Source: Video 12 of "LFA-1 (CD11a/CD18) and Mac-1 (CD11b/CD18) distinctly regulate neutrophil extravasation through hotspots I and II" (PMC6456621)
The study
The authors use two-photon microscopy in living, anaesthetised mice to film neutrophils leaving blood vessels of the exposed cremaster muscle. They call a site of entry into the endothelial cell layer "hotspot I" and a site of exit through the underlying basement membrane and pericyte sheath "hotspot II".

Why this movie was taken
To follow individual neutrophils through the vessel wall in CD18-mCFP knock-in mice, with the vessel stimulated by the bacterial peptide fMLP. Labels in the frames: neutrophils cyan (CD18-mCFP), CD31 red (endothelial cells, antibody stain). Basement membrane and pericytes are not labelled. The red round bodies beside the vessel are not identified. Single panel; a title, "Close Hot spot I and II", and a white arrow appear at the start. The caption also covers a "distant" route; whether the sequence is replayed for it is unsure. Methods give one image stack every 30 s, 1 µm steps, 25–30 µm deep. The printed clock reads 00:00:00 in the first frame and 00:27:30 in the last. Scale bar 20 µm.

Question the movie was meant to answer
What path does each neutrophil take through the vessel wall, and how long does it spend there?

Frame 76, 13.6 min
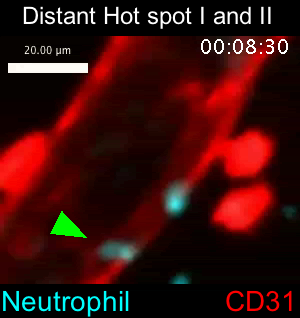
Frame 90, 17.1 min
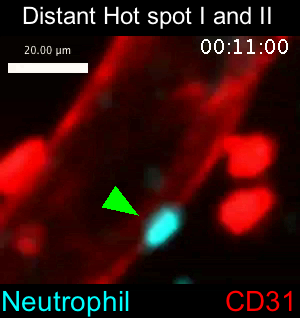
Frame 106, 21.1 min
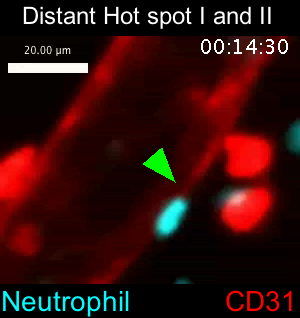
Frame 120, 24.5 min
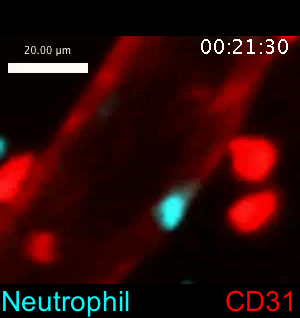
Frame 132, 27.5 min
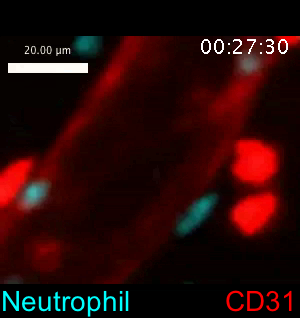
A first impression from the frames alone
A separate round CD31-positive body appears inside the vessel outline and changes in brightness while the vessel CD31 fades. Seen: a rounded CD31 signal about 7 µm across is faint by 9:30 on the printed clock and clear by 11:00. It is absent or indistinct before then. It stays to 27:30, and its look changes: crescent-like at 19:30, compact and bright at 21:00, dim with a bright centre at 25:30. It shifts by a few micrometres over this period. It has no obvious CD18 signal. The notes do not mention it. Its brightening at 21:00 runs against the general fading of CD31, so bleaching alone does not explain it. Known: platelets and several leukocytes carry CD31, so a CD31 antibody can label cells other than endothelium. Inference: it may be an adherent platelet clump or CD18-low cell in the lumen, a rounded or detaching endothelial cell, a local endothelial dome, or a perivascular cell or small vessel drifting into the imaged depth.

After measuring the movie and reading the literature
An unidentified red cell-sized body over a venule
In one movie, a single round, cell-sized object with the red vessel stain but no detectable neutrophil label lies over a small inflamed vein for about 20 minutes, shifting slightly and flickering in brightness; the movie cannot show what it is or whether it lies inside, in or outside the vessel.

Two decisive tests cannot be run on this file: depth (single slices or side views) and identity (markers for platelets, mast cells, macrophages or endothelial nuclei). What follows is one body, in one vessel, in one movie.

The body is real. It is present in 42 of 42 stacks from 7:00 to 27:30, measures about 8-10 µm, and has no CFP above display background in 9 of 9 frames tested. Its red signal varies with a detrended log spread of 0.29, against 0.02-0.06 for other red regions, while the wall stain roughly halves. Bleaching, display gain or compression cannot explain that.

The first report needs correcting. A rounded body is already at the left edge of the frame at 6:30, and an equally bright edge patch at 4:30 leaves earlier presence open. Its origin is therefore unseen. Part of its shift is tissue drift; about 3 µm remains over about 16 minutes.

What it is remains untested. The movie appears to be a depth projection, so lying inside the outline does not place the body in the lumen. Three larger red bodies without CFP sit outside this vessel, and Video 3 shows many CD31-bright clumps outside venules. I therefore favour a stained cell outside or in the wall, at about 45%. Against this, the external bodies are saturated, so their steadiness cannot be judged, and the Video 3 clumps are mostly irregular. A luminal cell or platelet clump (25%), a vessel tip (15%) and a rounded endothelial cell or dome (10%) remain possible.

The cause of the flicker is also unresolved. Of nine correlations tested, the left wall was negative (rho -0.47) and a curl at the right wall positive (+0.37); seven were null. Movement of the body at the edge of the imaged depth is a guess.

No repeat was seen in 0 of 5 other movies, only three of which had CD31 as red and none of which was a matched test. The paper does not mention the body in the passages read, but it is visible and unmarked in Fig. 6C and D. The nearest opened paper, PMC9672103, shows mast cells and macrophages beside cremaster venules. What is left as new is a single unidentified, flickering body, probably an ordinary stained cell.

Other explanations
1. CD31-labelled cell or platelet aggregate stuck to the luminal surface (about 25%). For: within the outline, changes shape, shifts about 3 µm relative to tissue; platelets and several leukocytes carry CD31 (established knowledge). Against: leukocytes carry CD18 and none is detected, though a dim cell under the display threshold is not excluded; net movement is slow for a crawling leukocyte.
2. Tip or cross-section of a small vessel moving in the stack (about 15%). For: capillaries cross venules in Video 3. Against: closed rounded outline with notches that move between frames, no attached tube visible.
3. Rounded or detaching endothelial cell, or endothelial dome (about 10%). For: CD31-positive, CD18 not detected, plausible size. Against: no gap is seen in the wall and no neutrophil inside, as a dome would need. Its first appearance at the crop edge leaves its origin unseen, so this is not evidence either way.
4. Image artefact from bleaching, gain or compression (under 5%). Against: other red regions vary 2-6%, the body 29%. Repeated title and held frames (56-75; 76-85; 96-105) were counted once or excluded.

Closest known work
Nearest opened: PMC9672103 (keyword passages). Mouse cremaster with injected anti-CD31 and anti-CD117; about 80% of perivascular mast cells lie within 20 µm of 20-40 µm post-capillary venules, and resident macrophages also line vessels. Same: tissue, stain type, immune cells beside venules. Different: cells identified by their own labels; no flickering CD31-bright body in the passages read. Left as new: only the one unidentified body and its flicker.
PMC11196655 (opened by keyword): i.v. anti-PECAM-1 in cremaster, 3D intravital imaging, used to mark junctions; no CD31-bright round bodies in the passages read.
Abstracts only, not opened: PMC10431918 (CD31 in neutrophil uropod detachment) and PMC8329926 (platelet extravasation in cornea).
Eight searches found no report of the same object; they cover titles and abstracts only.

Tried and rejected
Half-maximum sizing in a 13-px window capped the diameter and was replaced by thresholding. The first script failed on an import. The automatic search found no body before 7:00 although one is visible at 6:30, so it cannot date the onset; edge profiles are ambiguous at 4:30. Focus proxies gave two correlations of opposite sign and seven null ones, so focus is unresolved. Neutrophil brightness is a poor proxy because the cells move. Left-wall registration is unreliable in y.

